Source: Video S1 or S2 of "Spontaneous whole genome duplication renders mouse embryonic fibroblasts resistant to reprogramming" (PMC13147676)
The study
The authors culture primary mouse embryonic fibroblasts (MEFs), isolated from E13.5 embryos, follow nuclear number and DNA content as the cells are grown and passaged, and ask how genome content relates to reprogramming into pluripotent stem cells.

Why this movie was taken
It is part of the live-cell description of how individual MEFs progress through the cell cycle. The cells stably express the FUCCI reporter: mCherry-Cdt1(30–120), red, marks nuclei in G1, and mAG-Geminin(1–110), green, marks S/G2/M. Fluorescence is overlaid on phase contrast, so cell outlines are also visible. Single panel; no drug treatment is indicated for this set. Incucyte SX5, 10× objective, one image every 20 min; the printed clock runs from 0d 0h 0m to 1d 4h 0m. Printed scale bar 300 µm. Which cell the authors tracked is not marked in the frames shown.

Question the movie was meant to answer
How do the FUCCI colours, cell shape and number of nuclei change in individual cells over time, and does any cell divide, and if so how?

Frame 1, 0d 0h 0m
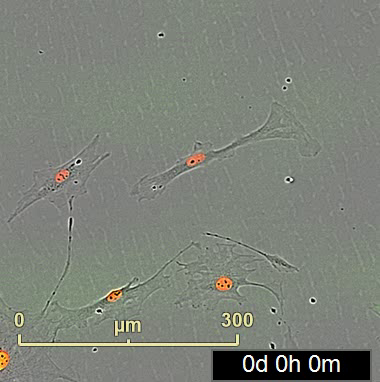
Primary mouse embryonic fibroblasts are growing here at low density, flattened on the substrate with room to spread, crawl and divide. The reporter reads out their cell-cycle proteolysis. Cells make both fragments continuously, but SCF-Skp2 destroys the Cdt1 fragment once S phase begins, while APC/C destroys the Geminin fragment from late mitosis through G1. A cycling cell should therefore swap Cdt1 for Geminin, round up, divide, and return to Cdt1 in its daughters. Following nuclear number tests whether division separates two cells or fails and leaves one binucleate or polyploid cell.

At the start, all five labelled nuclei carry Cdt1 signal, one of them cut by the field edge, so the population sampled is mostly in G1. Each visible labelled cell has a single oval nucleus with distinct nucleoli, and none is rounded for mitosis. The lower three nuclei appear to carry some Geminin signal as well, which would fit the G1/S transition, although the uneven Geminin-channel background there could contribute. The spread bodies, broad lamella and long tails indicate adherent, polarised, probably migrating cells. A small spindly cell shows no nuclear reporter; it may be in very early G1, a non-expresser or a fragment. DNA content cannot be read from these colours.

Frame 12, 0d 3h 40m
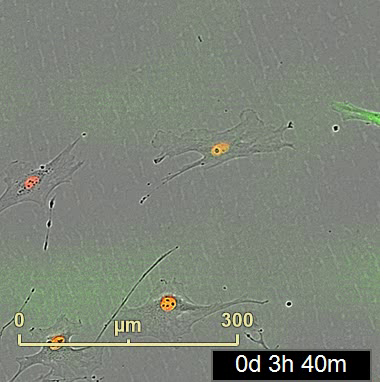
The upper central fibroblast is moving out of G1 into the G1/S transition. Its nucleus carried mainly Cdt1 until about 2 h, then gained Geminin by 3 h while keeping Cdt1. This overlap suggests APC/C-Cdh1 has been switched off, allowing Geminin to accumulate, before SCF-Skp2 clears Cdt1; the original FUCCI pair reads the balance of these two ligases (PMC10958192). The background beside this cell barely changes, so the shift is probably real, whereas it brightens around the lower cells from about 3h 20m. The left cell stays Cdt1-dominant, and the two lower cells keep mixed-looking signal, so the population is not synchronised. A Geminin-bright cell with a visible nucleus sits at the lower right edge from 20 min to 1h 20m, and another protrudes in higher up the same edge from about 2h 20m; both are probably in S/G2/M.

Cycle progression does not stop migration. Relative to the substrate, the transitioning cell carries its nucleus about 70 µm, mostly by 2h 40m, spreading a lateral lamella as its rear thins to beaded retraction fibres, which suggests uneven adhesion release. The lower left cell travels roughly 75 µm, trailing a long anchored tail, and the lower right about 45 µm. The reporter-negative spindly object is gone by 20 min, favouring a loose fragment or detached cell. No tracked cell rounds or divides, and each visible nucleus remains single.

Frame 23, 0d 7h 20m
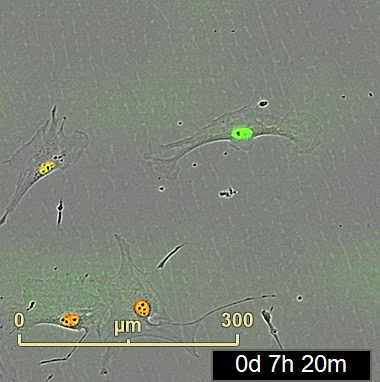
The upper central fibroblast has completed the Cdt1-to-Geminin switch and is now in S/G2, most likely S phase. Its mixed nucleus shifts towards Geminin by 4h 20m and is strongly Geminin-dominant by about 6h. This fits SCF-Skp2 destroying Cdt1 while Geminin, spared by inactive APC/C, accumulates. Its nucleus also enlarges, from roughly 320 to 500 µm² in outline, as growth through S phase would produce, though flattening could contribute. The left fibroblast follows, holding Cdt1 until about 5h 20m, then gaining Geminin from 6h, so each cell crosses G1/S on its own schedule.

The two lower cells keep a stable Cdt1-rich mixed signal throughout, so prolonged G1 or arrest, with background or bleed-through adding apparent Geminin, is more plausible than G1/S. Their nuclei close from roughly 160 to 100 µm apart and their lamellae meet, mainly because the lower right cell crawls about 50 µm towards its neighbour. The lower left cell's long trailing tail breaks between 4h 20m and 4h 40m, leaving its anchored end as a free fibre beside the pair.

All four nuclei remain single, with no rounding or division.

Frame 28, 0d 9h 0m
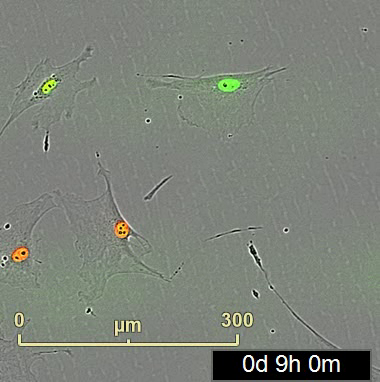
The upper fibroblast stays in S/G2 but moves its leading edge to one flank. Its nucleus remains Geminin-dominant while a small bulge beside it fans out by about 50 µm, mostly after 8h, and the former fans at both ends narrow. Rac/Arp2/3-driven actin assembly on the flank, with contraction at the ends, is the probable mechanism. Geminin accumulation clearly does not halt protrusion.

The left fibroblast moves further through G1/S: its mixed nuclear signal tilts steadily towards Geminin, as expected if APC/C-Cdh1 is off and Cdt1 destruction has begun.

The two lower cells stay Cdt1-rich, even as they leave the brighter Geminin-channel background, so prolonged G1 remains favoured. Their nuclei separate from about 100 to 145 µm and a gap opens below a narrow remaining contact, possibly contact inhibition of locomotion. The right one's trailing tail snaps between 8h and 8h 20m, leaving its anchored end behind.

All four nuclei stay single; none of these cells rounds or divides.

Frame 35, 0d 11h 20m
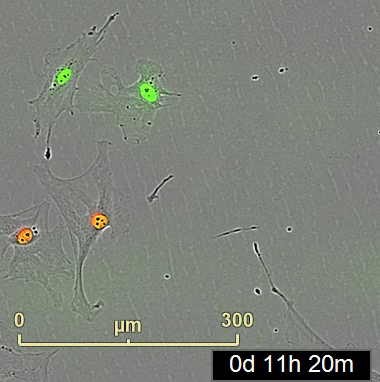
The left fibroblast completes its Cdt1-to-Geminin switch: its nucleus becomes clearly Geminin-dominant by about 10h 40m. It joins the upper central cell in S/G2, several hours later and probably through the same loss of Cdt1 to SCF-Skp2.

The upper central cell repolarises towards that neighbour while keeping strong Geminin signal. Its front fans out, its rear stretches into a thin tail, and its nucleus travels about 110 µm, fastest after 10h 40m. Between 11h and 11h 20m the tail retracts and the nucleus turns. Probably rear adhesions yielded to myosin contraction, releasing stored tension. As its front reaches the left cell, new lobes spread on both flanks, from contact inhibition or the sudden recoil.

The lower cells stay Cdt1-rich, supporting prolonged G1, although their nuclei close again to about 105 µm and their edges meet. Their earlier separation was therefore temporary. All four nuclei stay single, without rounding or division.

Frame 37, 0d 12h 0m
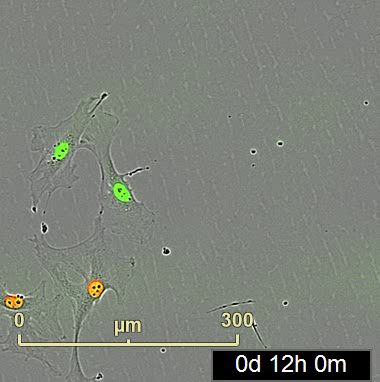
The upper central fibroblast resolves its two competing flank lobes into one new front and turns away from the left cell while still in S/G2. The lobe nearer the lower cells persists and broadens, while the opposite one is gone by 11h 40m. The nucleus follows the winner about 50 µm, faster in the first 20 minutes, after allowing for a field shift of roughly 100 µm. One Rac-driven protrusion probably suppressed its rival through tension and contractility. The old front stays attached to the left cell but narrows into a stalk, and the new front meets the lower right cell's upper arm by 11h 40m.

The left fibroblast frees itself from its anchored tail tip by 12h. A nearby cell-free fibre, probably a tail remnant, collapses into a compact body by 11h 40m, as expected when adhesion fails.

The reporters hold steady: Geminin dominates both upper cells and Cdt1 the lower pair. Nothing rounds or divides.

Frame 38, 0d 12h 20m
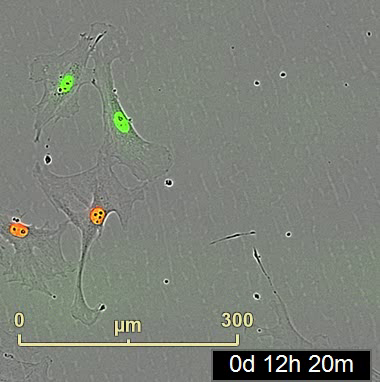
The upper central fibroblast is still in S/G2 and reabsorbs its old lateral tail while its new front keeps spreading. The beaded side fibre is gone by 12h 20m, leaving a smooth, taut flank, probably because its adhesions gave way and contractility pulled it in. After allowing for a field shift of about 95 µm, the front advances roughly 20 µm but the nucleus barely moves. The cell is stretching more than translocating, probably because it is still held at its former front. Membrane also spreads around that contact, though which cell owns it is unclear. The new front now touches the lower right cell's right arm, enclosing a small gap.

Geminin still dominates both upper nuclei and Cdt1 the lower pair. The lower left nucleus looks less mixed away from the brighter background, favouring prolonged G1. One apparently isolated fibre below now joins a cell's lamella, so it is probably a tail rather than a remnant. All four nuclei stay single; nothing rounds.

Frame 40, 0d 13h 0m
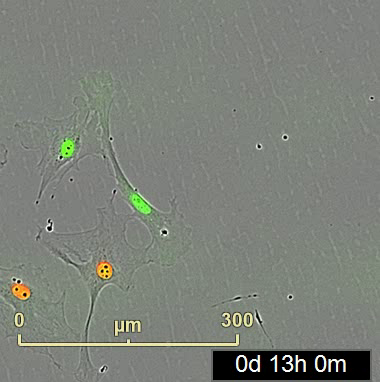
The upper central fibroblast, still in S/G2, stretches between two active lamellae. Its old end above the left cell is protruding again, not just anchored. The fan there spreads about 20 µm, mostly by 12h 40m. It continues through the stalk and shares the cell's faint Geminin-channel haze, so the membrane of unclear ownership is probably this cell's.

The opposite front advances about 25 µm. The nucleus lags by 12h 40m, then moves about 30 µm towards this front and elongates along the cell axis, allowing for the field shift. Tension from the front, released as the flank let go, probably pulled it. The flank's contact with the lower right cell thins to a strand by 12h 40m and breaks by 13h. The right-arm contact holds. A particle at the front moves rearward, perhaps on retrograde actin flow.

Cdt1 still dominates the lower pair and Geminin the upper pair. All four nuclei stay single and nothing rounds.

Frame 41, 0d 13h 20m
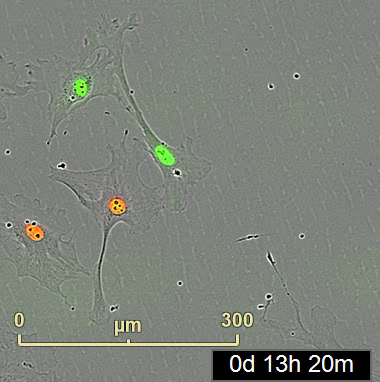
The upper central fibroblast, still in S/G2 with strong nuclear Geminin, brings its nucleus forward into its front. Allowing for a field shift of about 85 µm, the nucleus travels roughly 25 µm while the front gains only about 10 µm, and it becomes shorter and broader. Probably tension that was stretching it along the axis has eased. The front splits into two lobes, one still touching the lower right cell. The fan at its old end turns ragged and draws back slightly, so its renewed protrusion did not last, and the front is probably winning.

The lower right fibroblast spreads a lamella between two arms on that side, filling a concave edge, while its nucleus barely moves. Spreading therefore continues in a Cdt1-rich cell. A neighbour enters beside the left cell and its protrusion reaches that cell's edge.

The FUCCI states hold: Geminin in the upper pair, Cdt1 in the lower. All four nuclei stay single, and nothing rounds or divides.

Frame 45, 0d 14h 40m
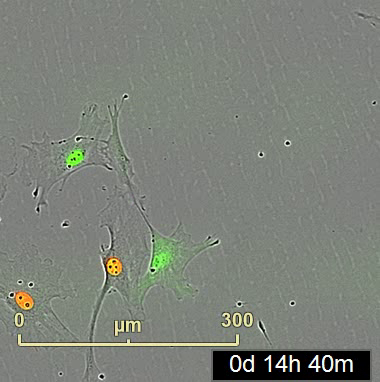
The upper central fibroblast suddenly loses tight nuclear confinement of Geminin: by 14h 40m the reporter, held in a sharp nucleus at 14h 20m, has spread through the whole spread cell body, leaving a fainter, patchy nuclear region. A loss within 20 minutes points to a breached nuclear barrier. Interphase envelope rupture is the likelier reading, because the cell stays flat, angular and anchored by its stalk instead of rounding. Early mitosis, with Cdk1-cyclin B breaking the envelope down, remains possible; more than 8h of Geminin dominance would allow it, and no chromosomes can be resolved. Either way, persisting Geminin suggests APC/C has not yet destroyed it.

Mechanical strain is a plausible trigger. The nucleus advances about 50 µm beyond the field shift by 14h 20m, then nearly stops, while the stalk to the old end thins to a thread, so the leak begins in a stretched cell. In other cells, cytoskeletal compression ruptures the envelope at weakened lamina (PMC8657813).

The lower right cell's side arm detaches and collapses between 14h and 14h 20m, probably by contractile recoil, while its long tail holds. Cdt1 still dominates the lower pair, and the left cell keeps nuclear Geminin. No cell has divided.

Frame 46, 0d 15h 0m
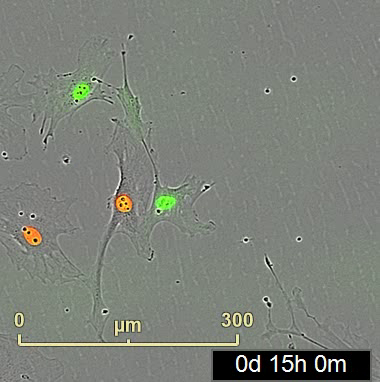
The upper central fibroblast has probably ruptured and resealed its nuclear envelope rather than entered mitosis. Geminin is concentrated again in one sharp-edged oval nucleus with nucleolus-like dark spots, at its former brightness, while the cytoplasm has dimmed but keeps some signal. ESCRT-III resealing followed by nuclear import would explain this recovery within 20 minutes. In lamin A/C-deficient MEFs, quickly repaired ruptures regain half their nuclear signal in about 13 minutes, although that study reports never seeing spontaneous ruptures in normal fibroblasts (PMC4962089). Completed or slipped mitosis fits poorly: APC/C should have removed Geminin, and the cell never rounded or gained a second nucleus. The preceding nuclear advance in a stretched cell makes mechanical strain a plausible trigger, and the cell is most likely still in S/G2.

Reporter haze also brightens in its old end beyond the stalk, supporting cytoplasmic continuity. That end narrows from two prongs to one spike as its bulk shifts towards the stalk. At the front, the upper arm shortens while the lower lobe extends, each by roughly 15 µm after allowing for the field shift.

The other FUCCI states hold; all four nuclei are single.

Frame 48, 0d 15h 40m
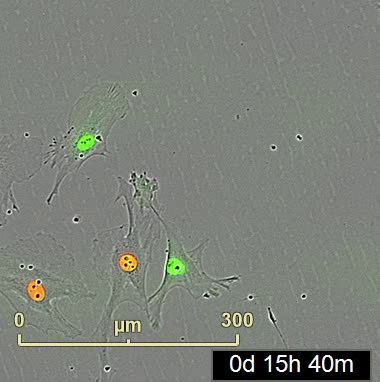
The upper central fibroblast releases its old end. That end's spike and its contact with the left cell are gone by 15h 20m; after allowing for a field shift, its tip retracts nearly 90 µm, then only about 10 µm more by 15h 40m. This fast-then-slow recoil fits failed adhesions freeing tension built up by myosin. The end collapses into a compact, ruffled mass over the lower right cell's lamella, still tethered by the stalk. Meanwhile the lower lobe of the front extends about 30 µm, so it is winning.

This cell's Geminin is again sharply nuclear and its cytoplasm dimmer, supporting resealing and re-import after nuclear rupture, in a cell still in S/G2.

The left cell, freed from that contact, broadens its lamella into a smooth fan and draws its opposite flank into beaded retraction fibres, so it now looks polarised. The lower right cell spreads a new lamella of about 30 µm on the side facing its lower left neighbour, while its nucleus stays put.

Cdt1 still dominates the lower pair. All four nuclei are single; none divides.

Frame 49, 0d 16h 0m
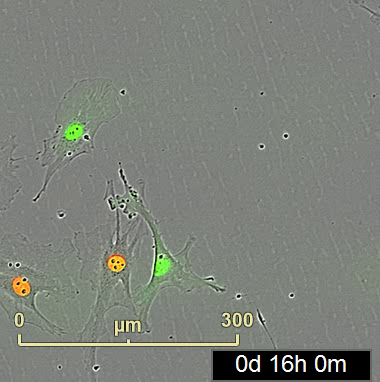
The upper central fibroblast, still in S/G2, refills its collapsed old end rather than discarding it. Its thread-like stalk becomes a broad arm with faint Geminin haze, probably because recoil and contractility are driving cytoplasm through it. Allowing for a field shift of about 16 µm, the ruffled mass moves roughly 20 µm towards the nucleus, lying across the tips of the lower right cell's arms and leaving a beaded spike near its old tip. At the front, one tip withdraws while the other gains about 10 µm. The nucleus barely moves. Nuclear Geminin does not dim, so the brighter cytoplasm is more likely thicker cytoplasm than a renewed leak, although the nuclear edge looks softer.

The left fibroblast, also in S/G2, moves its nucleus about 12 µm towards its fan while its tail holds. Its flank loses most retraction fibres as its neighbour's edge withdraws, leaving a thin strand between them.

The lower pair, still Cdt1-dominant, extend lamellae until they meet. All four nuclei stay single; none divides.

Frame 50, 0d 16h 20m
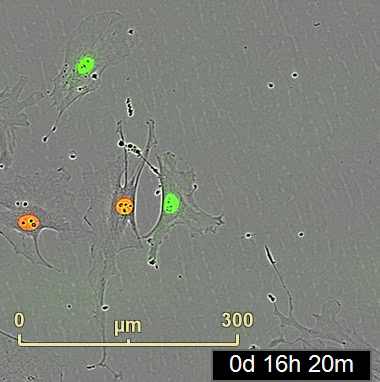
The upper central fibroblast, still in S/G2, empties its old end back into the cell body, so the refilling was brief. Over 20 minutes the broad arm drains to a thread with a beaded knot still pinned on the lower right cell's arm. The distal spike becomes a beaded remnant with no link visible now, as expected when actomyosin contraction outpaces adhesion release. The body shortens and broadens, a ruffled lobe spreads beside the thread, and the lower front lobe shrinks to a narrow, knobbed stalk. It is therefore no longer winning. Geminin stays in one sharp-edged nucleus with clear nucleoli, arguing against a renewed leak; the haze probably reflects thicker cytoplasm. This compaction is not mitotic rounding.

The lower right cell's two arm tips stay in place as the mass withdraws from them.

The left fibroblast, also in S/G2, advances its nucleus about 10 µm towards its fan while its tail holds. The lower pair remain Cdt1-dominant and in contact. All four nuclei stay single.

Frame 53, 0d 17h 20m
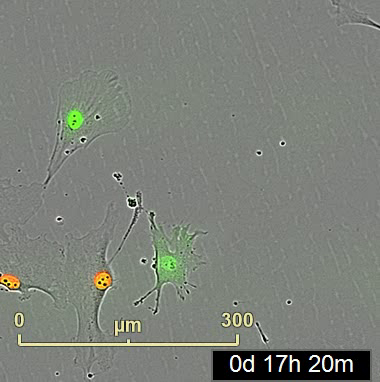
The upper central fibroblast again loses tight nuclear confinement of Geminin. Its nucleus is bright at 16h 40m, drops by about a third by 17h as the cytoplasm brightens, and stays dim at 17h 20m, so this loss outlasts the brief one at 14h 40m. A nuclear outline and dark nucleolus-like spots remain, and the cell is spiky rather than round. A second envelope rupture fits those persisting structures; early mitosis, with the nuclear barrier opening, fits the lasting loss. Recovery of nuclear signal would favour rupture and rounding would favour mitosis. The cell also loses its lower contact with the lower right cell, and its front withdraws into short spikes, suggesting strong contraction on patchy adhesions.

A beaded strand becomes visible between its old knot and the distal remnant, so membrane probably still joined them.

The lower right cell resorbs one arm by 16h 40m and thins the other, while keeping Cdt1 like its neighbour. The left cell, still Geminin-rich, advances its nucleus about 18 µm as its tail shortens by about 30 µm, a productive migration cycle. All four nuclei stay single.

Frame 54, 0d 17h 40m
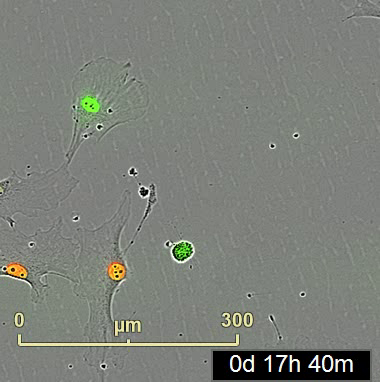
The upper central fibroblast rounds up, probably entering mitosis. Within 20 minutes it pulls in all its spikes and becomes a phase-bright sphere about 30 µm across, with Geminin throughout. Integrin adhesion loss, RhoA-driven cortical tension and osmotic swelling probably shape it, as in other mitotic cells. It rounds within about 10 µm of its former nucleus, leaving faint retraction fibres. Persistent Geminin means APC/C has not yet destroyed it, and nearly 12 hours of Geminin dominance fits S/G2. Rounding makes early mitosis the better reading of the Geminin dispersal seen from 17h, although a rupture just before mitosis could look the same. Chromosomes cannot be resolved, and the mottled interior leaves apoptotic or stress detachment possible; a small body touching the sphere is probably a particle that already lay beside the cell. Division would decide it.

The link to its knot breaks, leaving knot and remnant beside the lower right cell's arm. The left cell, still Geminin-rich, advances its nucleus about 10 µm as its tail retracts about 25 µm and a neighbour's lamella follows. The lower pair stay Cdt1-rich with single nuclei.

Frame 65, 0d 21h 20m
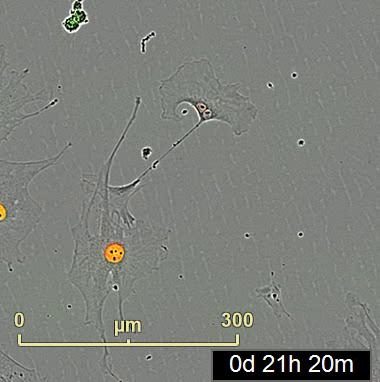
The upper central fibroblast exits mitosis without separating into two daughters and becomes one binucleate cell. Geminin falls to background by 18h, as expected once APC/C destroys it, while the sphere divides into two lobes, then three by 18h 20m. The lobes merge instead of parting: the mass is flattening by 18h 40m and is a single disc by 19h, already with two nuclei side by side. Faint Cdt1 follows, fitting early G1, so simple death is ruled out. Furrow ingression then regression would explain the lobes, but late-mitotic blebbing with weak RhoA–actomyosin ingression could look the same. If it entered with 4C DNA, it now holds two 2C nuclei. The cell polarises, and its nuclei advance about 65 µm after 20h 40m, drawing out a tail over the lower right cell.

The left cell keeps nuclear Geminin until 20h 40m, is a Geminin-filled oval at 21h, and is a doublet with dimmer Geminin at 21h 20m, as expected of anaphase or cytokinesis, though separation is not yet seen. An edge neighbour appears to have two Geminin-positive nuclei at 20h; if it is one cell, binucleate cells can enter S/G2. The lower left cell, now cut by the field edge, begins to gain Geminin beside its Cdt1 by 21h 20m, weakening permanent arrest. The lower right cell stays Cdt1-rich and mononucleate while spreading a broad lamella.

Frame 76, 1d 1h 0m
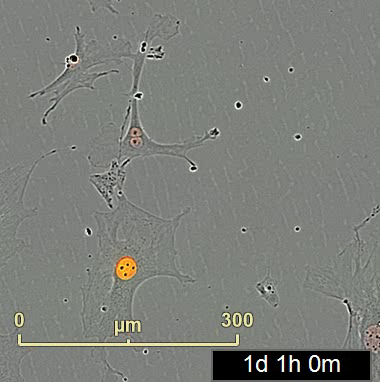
The fibroblast that failed cytokinesis stays binucleate and moves deeper into G1: both nuclei gain Cdt1 together, as expected when they share cytoplasm with SCF-Skp2 inactive. Their similar size suggests balanced segregation, but DNA content is unknown. The cell drops its old tail by 21h 40m and trails a new one, which snaps by 23h 20m. Its paired nuclei reverse from about 22h 40m, travelling roughly 50 µm, before nearly stopping while three arms compete. The abandoned tail's foot probably forms the granular, anucleate fragment over the lower right cell.

The left cell most likely divides normally. Its Geminin-dimmed doublet stretches into a rod by 21h 40m, and by 22h one end respreads, tethered by a beaded strand leading away. At 23h 20m a second small cell with equally faint Cdt1 lies about 125 µm off in that direction, on ground that was empty at 20h. Separation itself falls beyond the field edge.

The lower left cell, cut by the field edge, is clearly mixed by 21h 40m, its Geminin having risen while Cdt1 persists, so it probably enters G1/S after about 21h in Cdt1-rich G1. The lower right cell remains Cdt1-rich with one enlarging nucleus, consistent with prolonged G1 arrest, while resorbing its long arm and drawing its edges into concave arcs.

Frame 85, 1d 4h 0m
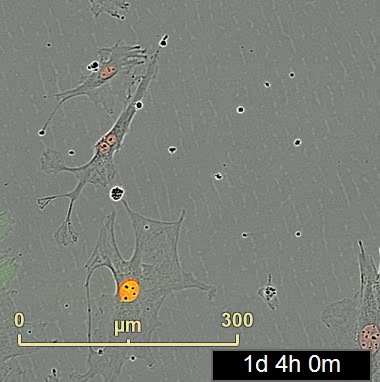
The lower right fibroblast probably ruptures and reseals its nuclear envelope while in G1. At 1d 3h 20m its Cdt1 reporter floods the cytoplasm and the nucleus dims; by 1d 3h 40m the signal is nuclear again. A Cdt1-rich cell should not be in mitosis, and the leak coincides with a new concave edge opening beside the nucleus, so actomyosin tension is a plausible trigger. The similar 14h 40m episode in the upper cell is therefore more credible as a rupture.

The binucleate cell resolves its competing arms: a lower-left lamella broadens as the side arm thins, then disappears by 1d 4h. The nuclei stay paired, keep equal Cdt1 signal and end about 40 µm from where they began. From 1d 3h 40m that lamella collapses into branched stalks, so the new front is unstable.

The anucleate fragment rounds and condenses, losing adhesion or dying. The left cell now shows what looks like one Cdt1-positive nucleus, clear of the particles, and its likely sister, in view at 1d 3h 40m, carries similarly faint Cdt1, favouring normal division. Faint Geminin haze at the field edge, where the lower left cell was last seen, may be its S/G2 cytoplasm. Nothing divides; the failed cytokinesis leaves a viable binucleate G1 cell at the movie's end.

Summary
These fibroblasts run individual, unsynchronised cell cycles while they keep migrating. Regulated proteolysis sets the reporters: Cdt1 is expected to disappear as SCF-Skp2 acts in S phase, and Geminin when APC/C acts from late mitosis. At 0h all labelled nuclei carry Cdt1. The upper central cell gains Geminin by 3h, which dominates by about 6h; the left cell follows, clearly switched by about 10h 40m. Both keep crawling through S/G2 as their nuclei roughly double in area, extending competing lamellae and snapping free of anchored tails.

The upper central cell disperses its Geminin at 14h 40m and re-concentrates it by 15h, probably through transient nuclear rupture. It disperses Geminin again from 17h, probably at or just before mitotic entry, and is round by 17h 40m. Geminin is gone by 18h; the lobed mass flattens by 18h 40m and is one disc with two nuclei by 19h. The left cell is round at 21h, a doublet at 21h 20m, loses Geminin by 22h and respreads smaller. The lower left cell gains Geminin by 21h 40m, after about 21h in Cdt1-rich G1. The lower right cell stays Cdt1-rich for all 28 h without dividing.

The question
The movie answers clearly for one cell and probably for a second. The upper central fibroblast goes from one Cdt1-positive nucleus (0h), through Geminin (12h) and rounding (17h 40m), to one spread body with two nuclei (19h) and faint Cdt1 to the end. It therefore most likely completed nuclear division but failed cytokinesis. It is two-lobed at 18h and three-lobed at 18h 20m before the lobes merge, so furrow regression is plausible, but blebbing without ingression or rapid sister re-fusion cannot be separated at this sampling. The left cell most likely divided normally: its doublet stretches out, one daughter respreads on a tether, and at 23h 20m a matching small Cdt1-faint cell stands about 125 µm away on ground empty at 20h. The separation itself is out of view. FUCCI gives phase, not DNA content, and this sample cannot give a failure rate.

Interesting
1. Reporters leak and return within about 20 minutes: Geminin in S/G2 (14h 40m to 15h) and Cdt1 in the lower right cell (1d 3h 20m to 1d 3h 40m). This suggests nuclear envelope rupture under contractile strain, perhaps exposing DNA to damage. It would be unexpected, since one live study saw no spontaneous ruptures in normal fibroblasts, only in lamin-deficient MEFs (PMC4962089). Confidence is moderate. Test with an NLS reporter, cGAS or BAF recruitment, γH2AX, lamin A/C levels and myosin inhibition.

2. The lower right cell keeps strong Cdt1 plus apparent Geminin signal while its nuclear outline grows from about 370 to 800 µm². It may be arrested, senescent or already 4C in G1; a cell in a companion movie of this paper passes from Geminin back to Cdt1 without rounding, so mitosis can apparently be skipped. Bleed-through or flattening could also contribute. Confidence is high for non-division and nuclear enlargement, low for cause. Test with DNA quantification, EdU, p21 and single-reporter controls.

3. The binucleate cell's nuclei gain Cdt1 equally, and an edge cell at 20h seems to hold two Geminin-positive nuclei. Binucleate MEFs may re-enter S phase together, raising ploidy, whereas most tetraploid cultured cells are reported to arrest through p53 (PMC4505553). Confidence is high for matched Cdt1, low for re-entry. Test with longer tracking, EdU, DNA content and p53 status.

